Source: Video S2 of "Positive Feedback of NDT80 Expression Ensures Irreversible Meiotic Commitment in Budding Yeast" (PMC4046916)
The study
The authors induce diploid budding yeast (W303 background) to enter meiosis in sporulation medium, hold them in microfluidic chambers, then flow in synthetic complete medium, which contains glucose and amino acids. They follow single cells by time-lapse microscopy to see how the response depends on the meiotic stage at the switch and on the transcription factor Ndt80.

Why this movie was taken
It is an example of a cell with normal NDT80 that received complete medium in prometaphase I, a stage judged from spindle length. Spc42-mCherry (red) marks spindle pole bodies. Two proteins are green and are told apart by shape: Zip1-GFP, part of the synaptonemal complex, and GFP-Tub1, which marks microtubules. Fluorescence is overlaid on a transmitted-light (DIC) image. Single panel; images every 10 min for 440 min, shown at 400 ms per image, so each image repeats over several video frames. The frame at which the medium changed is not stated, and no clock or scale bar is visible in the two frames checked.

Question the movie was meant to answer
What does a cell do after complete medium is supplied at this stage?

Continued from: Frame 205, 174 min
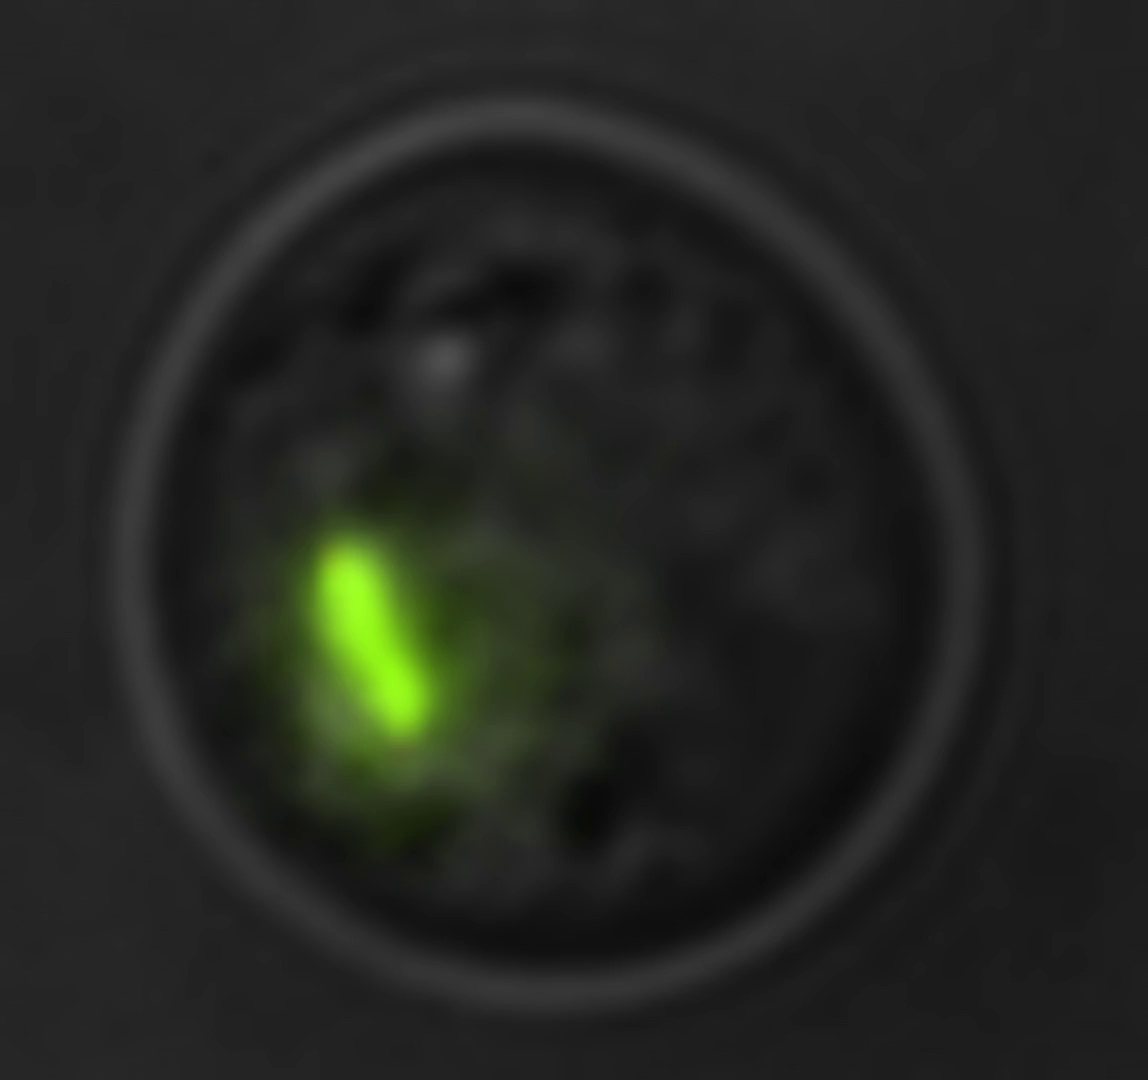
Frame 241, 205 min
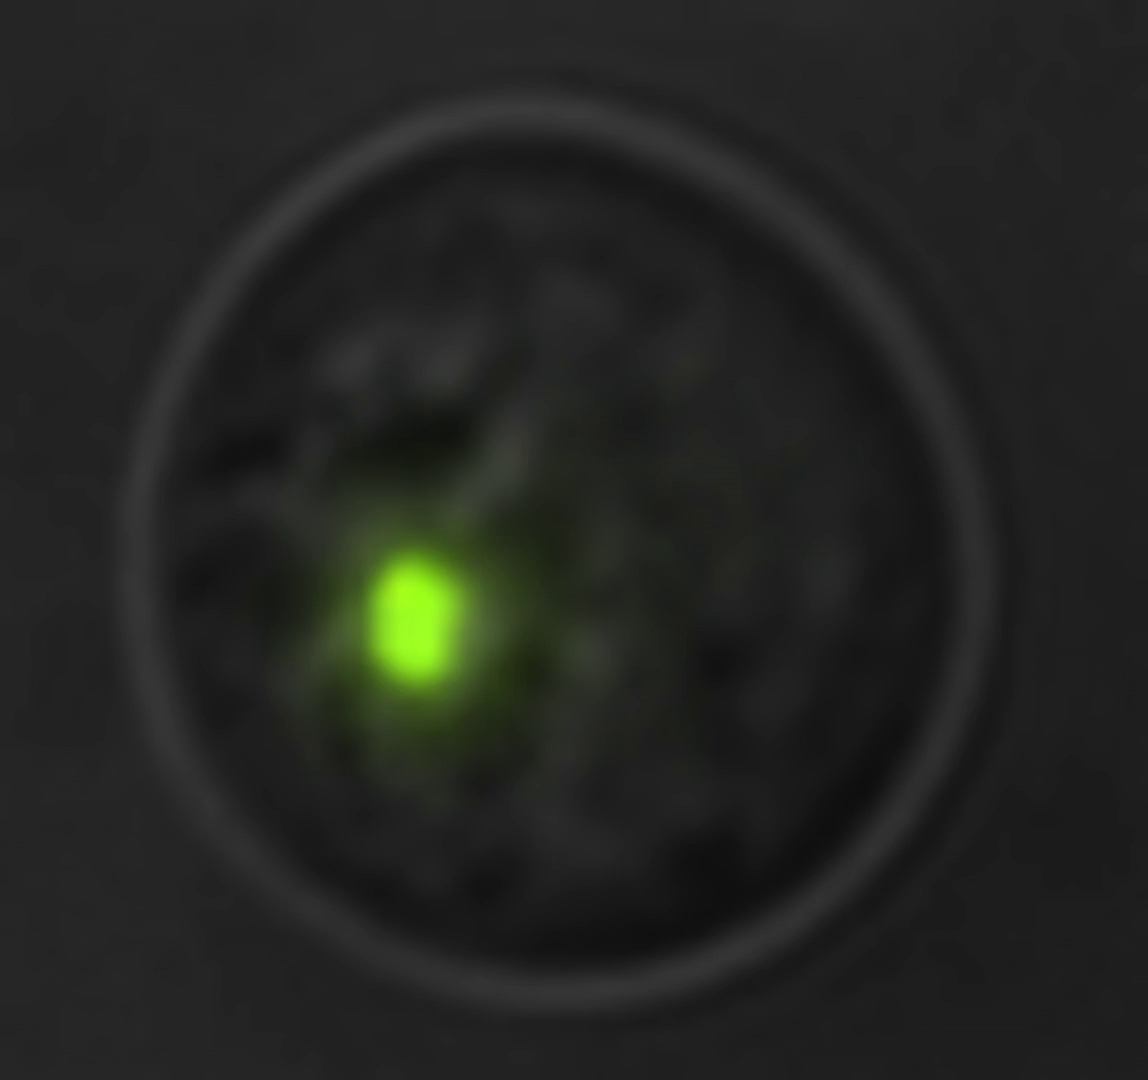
The cell has not entered anaphase I: its microtubules remain in one compact body, with no elongated spindle or divided nucleus. By 184 min the GFP-Tub1 rod had become a blunt body about two-thirds as long and only slightly wider, and it stays short through 205 min, rounder at 194 min and oval again now. A meiosis I spindle tilted toward the line of view is the simplest explanation. Real shortening is possible too, as attached chromosomes pull the poles together, or as the spindle responds to new medium. Only a faint Spc42 trace toward one end has reappeared at 205 min, so pole separation cannot be measured, and return to a one-sided array cannot be excluded.

The spindle shifts only slightly within the cell, unlike the large excursions before 130 min. The diffuse nuclear signal is back at the low level seen since 143 min, consistent with Zip1 having been released. About 30 min after the probable medium switch the cell has regained little of its lost size and has no bud. Two other cells in this study that returned to growth budded only some 160–180 min after their own shrinkage, so it is too early to read its choice from budding.

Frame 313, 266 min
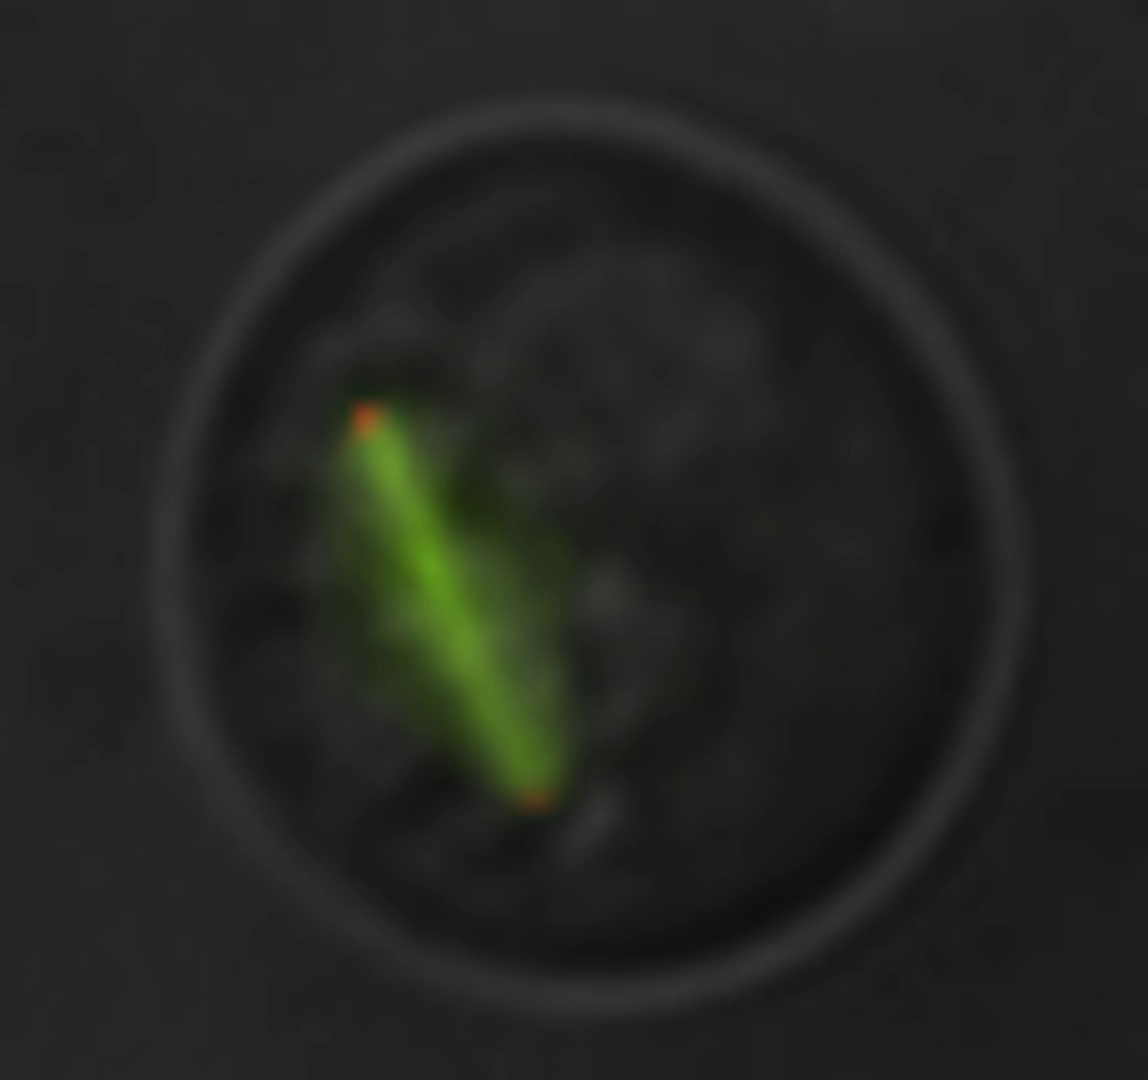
The cell has carried its meiosis I spindle through metaphase-like lengths and has probably just entered anaphase I. The compact body at 205 min reopened by 215 min into a rod about a quarter of the cell's diameter long, so it was most likely a tilted or shortened bipolar spindle, and return to a one-sided array now looks unlikely. Its apparent length then rose and fell between about a quarter and just over a third of the diameter while it swung, with Spc42 at both ends by 246 min.

Between 256 and 266 min the spindle reached about half the diameter. Both poles are in view, as at 246 min when it was about a third shorter, so tilt alone is unlikely to explain this. GFP-Tub1 is dimmer, as expected if similar tubulin is spread over a longer spindle. Separase has probably cut arm cohesin, letting homologs part, although chromosomes are unlabelled.

No bud has formed. If the shrinkage at 174 min marked the arrival of complete medium, the cell has gone on with meiosis for about 90 min since then. It regained only 1–2% of its diameter, mostly by 236 min, and has not clearly grown since.

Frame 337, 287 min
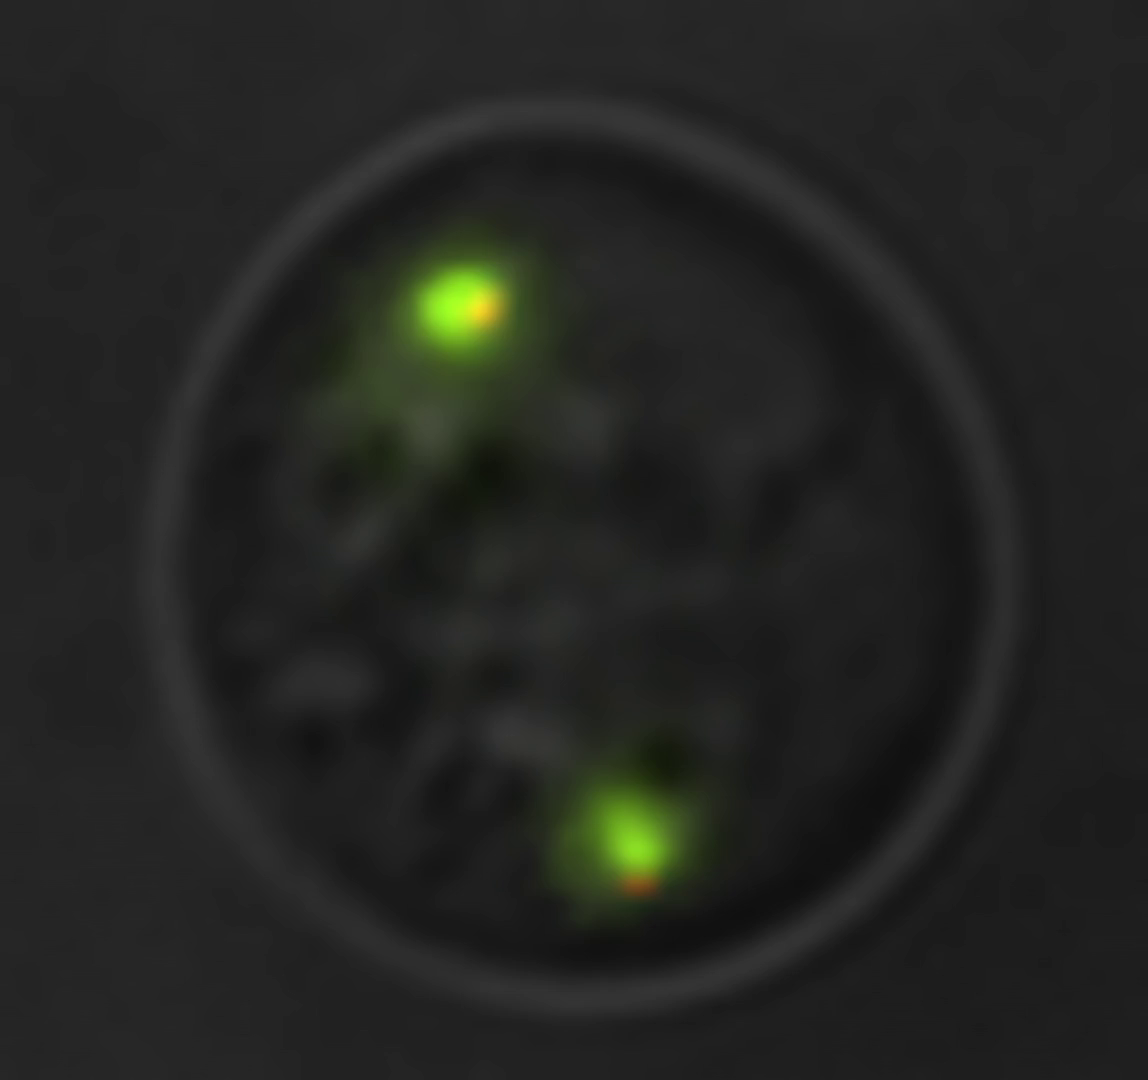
The cell has completed anaphase I and taken its spindle apart, confirming the onset suggested at 266 min. By 276 min the spindle had lengthened from about half to almost 90% of the cell's diameter, carrying the Spc42-marked poles close to opposite sides of the cortex. It was thin and bowed, brightest near the poles and faint along its central half, with a slight rise midway where overlapping midzone microtubules would lie. That is expected if motors slide the overlap apart while the cell's edge limits the poles.

By 287 min no GFP-Tub1 connects the poles. Tubulin has gathered into a compact, bright body beside each one, and the poles have drifted inward to about two-thirds of a diameter apart, probably because nothing now pushes them outward. Partial Cdk inactivation and Cdc14 release drive this disassembly in other work. Only one Spc42 focus shows at each body, so these could be one-sided arrays or the first short meiosis II spindles.

The cell finished meiosis I without budding, about 110 min after complete medium probably arrived. This fits commitment but does not prove it, because another cell filmed in this study divided once and then budded.

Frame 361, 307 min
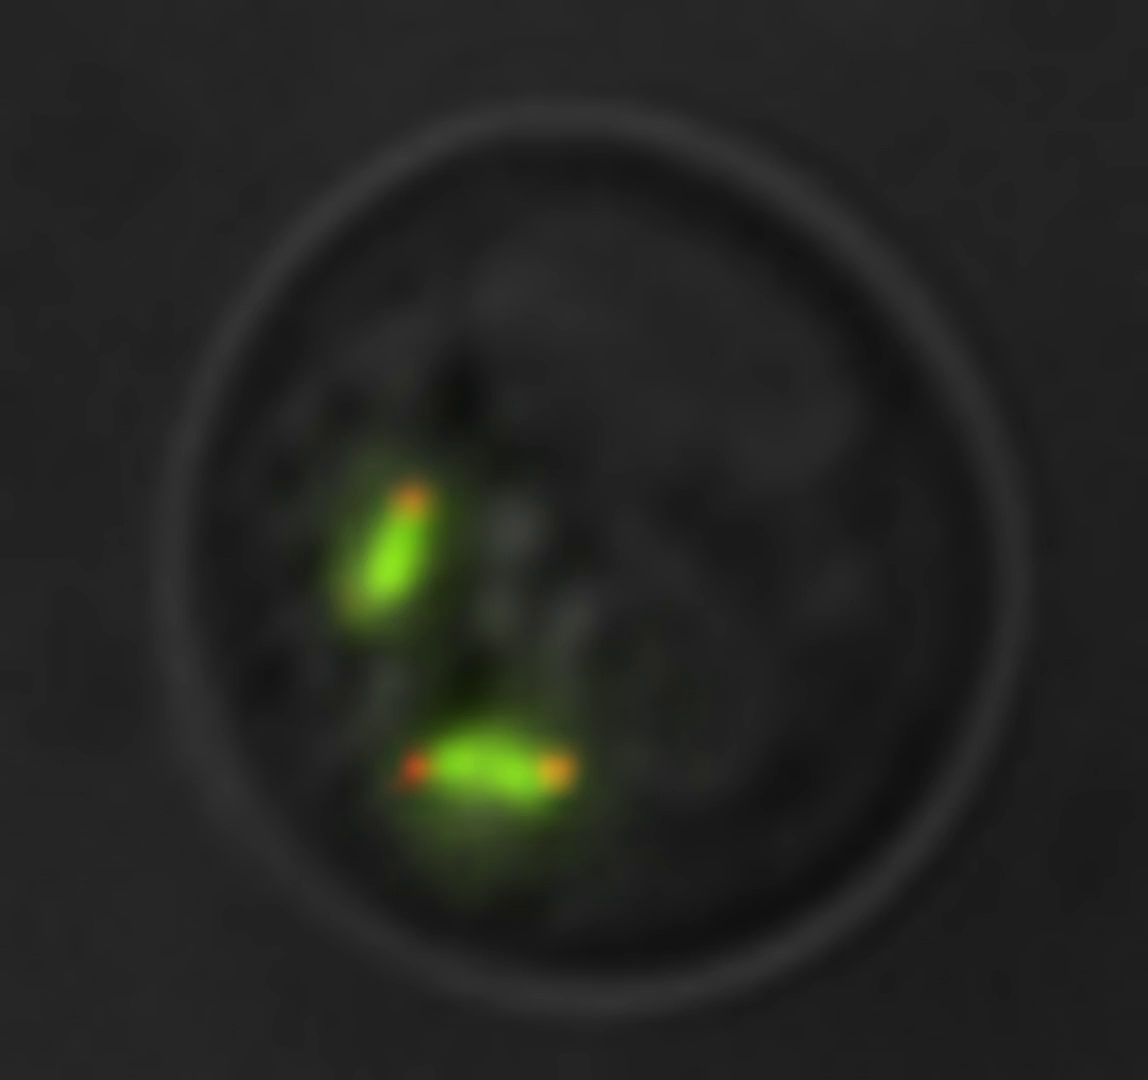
The cell has entered meiosis II and built a second pair of spindles, so it went on to the second division with no return to growth. By 297 min one compact body had become a short GFP-Tub1 rod with Spc42 at both ends, and by 307 min the other is also a rod, with one clear Spc42 focus and a faint second. Each pole body inherited from meiosis I must therefore have duplicated and separated. In other work this happens without DNA replication, as Cdk activity recovers.

Both spindles are about a sixth of the cell's diameter long, so anaphase II has not begun; sister chromatids, unlabelled here, are probably still joined by protected centromeric cohesin.

The spindles drew together, mostly after 297 min, from about two-thirds to just over a quarter of a diameter apart. Yeast usually keeps one continuous nucleus through both divisions, so the stretched nucleus has probably recoiled and rounded up around both spindles. No bud has formed.

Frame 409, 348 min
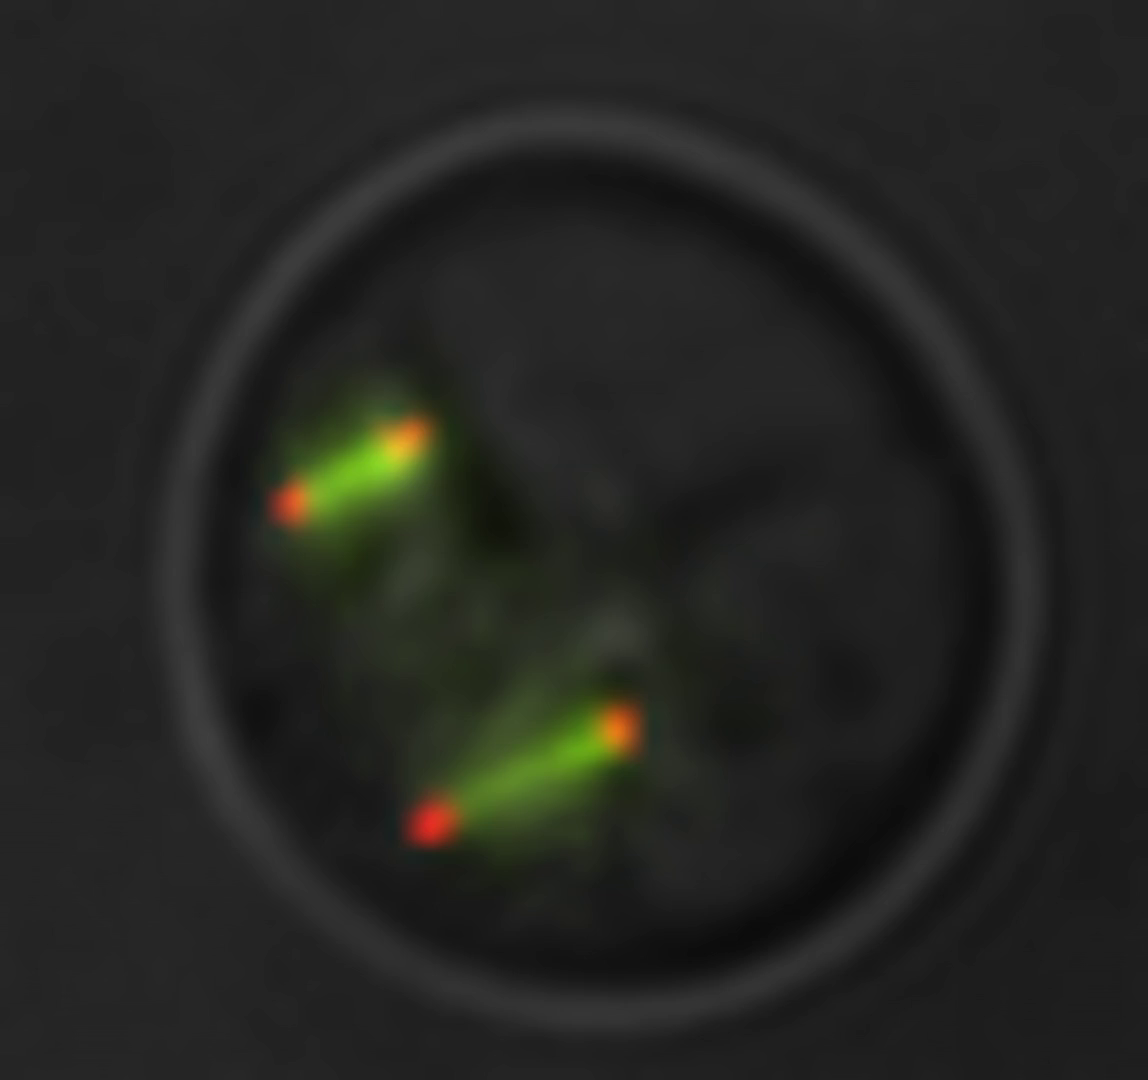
The cell is holding two bipolar meiosis II spindles, probably in metaphase II, and one may be nearing anaphase II. By 321 min the spindle with a faint second pole at 307 min shows Spc42 at both ends, confirming that both pole bodies duplicated. It is still about a sixth of the cell's diameter long at 348 min; at 341 min it briefly looked like a spot with overlapping poles, best explained by tilt.

The other spindle looked only half as long at 327 min, probably also tilted, then reached about a quarter of the diameter by 341 min and held there. Its GFP-Tub1 is thinner and dimmer, consistent with microtubules sliding apart in early anaphase, but a metaphase spindle lying flatter in focus remains possible.

The spindles also moved apart, mostly by 327 min, from just over a quarter to about two-fifths of a diameter, so the recoil suggested earlier has partly reversed. A reshaped or rotating nucleus could explain this. Large, smooth compartments, probably vacuoles, now fill much of the cell away from the spindles and confine them to the granular cytoplasm, so they may also be pressing on the nucleus. The cell has no bud and continues meiosis.

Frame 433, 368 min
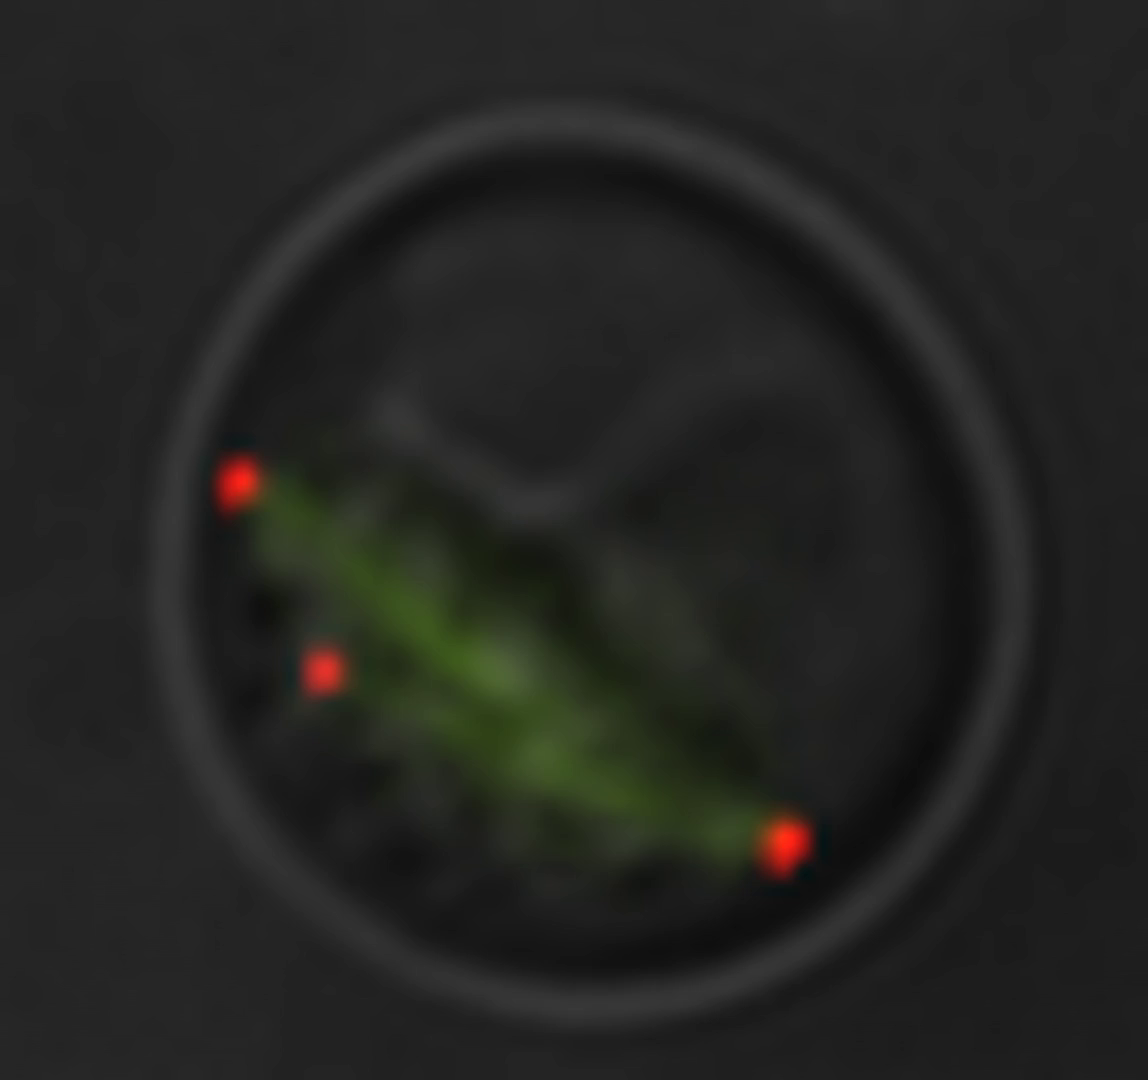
The cell has entered anaphase II, with both spindles elongating within the same 10 min. At 358 min one was still a short, bright GFP-Tub1 rod, swung by nearly 90° with only one Spc42 focus visible, and the other measured just over a quarter of the cell's diameter. By 368 min two dim, fibrous microtubule tracks run from separate Spc42 foci toward a third near the opposite cortex. They span roughly three-quarters and at least half of the diameter. The fourth pole probably overlaps the third or lies out of focus.

The near-synchrony fits one cytoplasm in which APC/C activity triggers separase for both spindles. Separase has probably cut the remaining centromeric cohesin, letting sister chromatids part, though chromosomes are unlabelled. Because the longer spindle barely grew before this, it was more likely in metaphase at 348 min than in early anaphase.

The cell has no bud, so it has carried on into the second division, strengthening the case for commitment; spores are not yet visible.

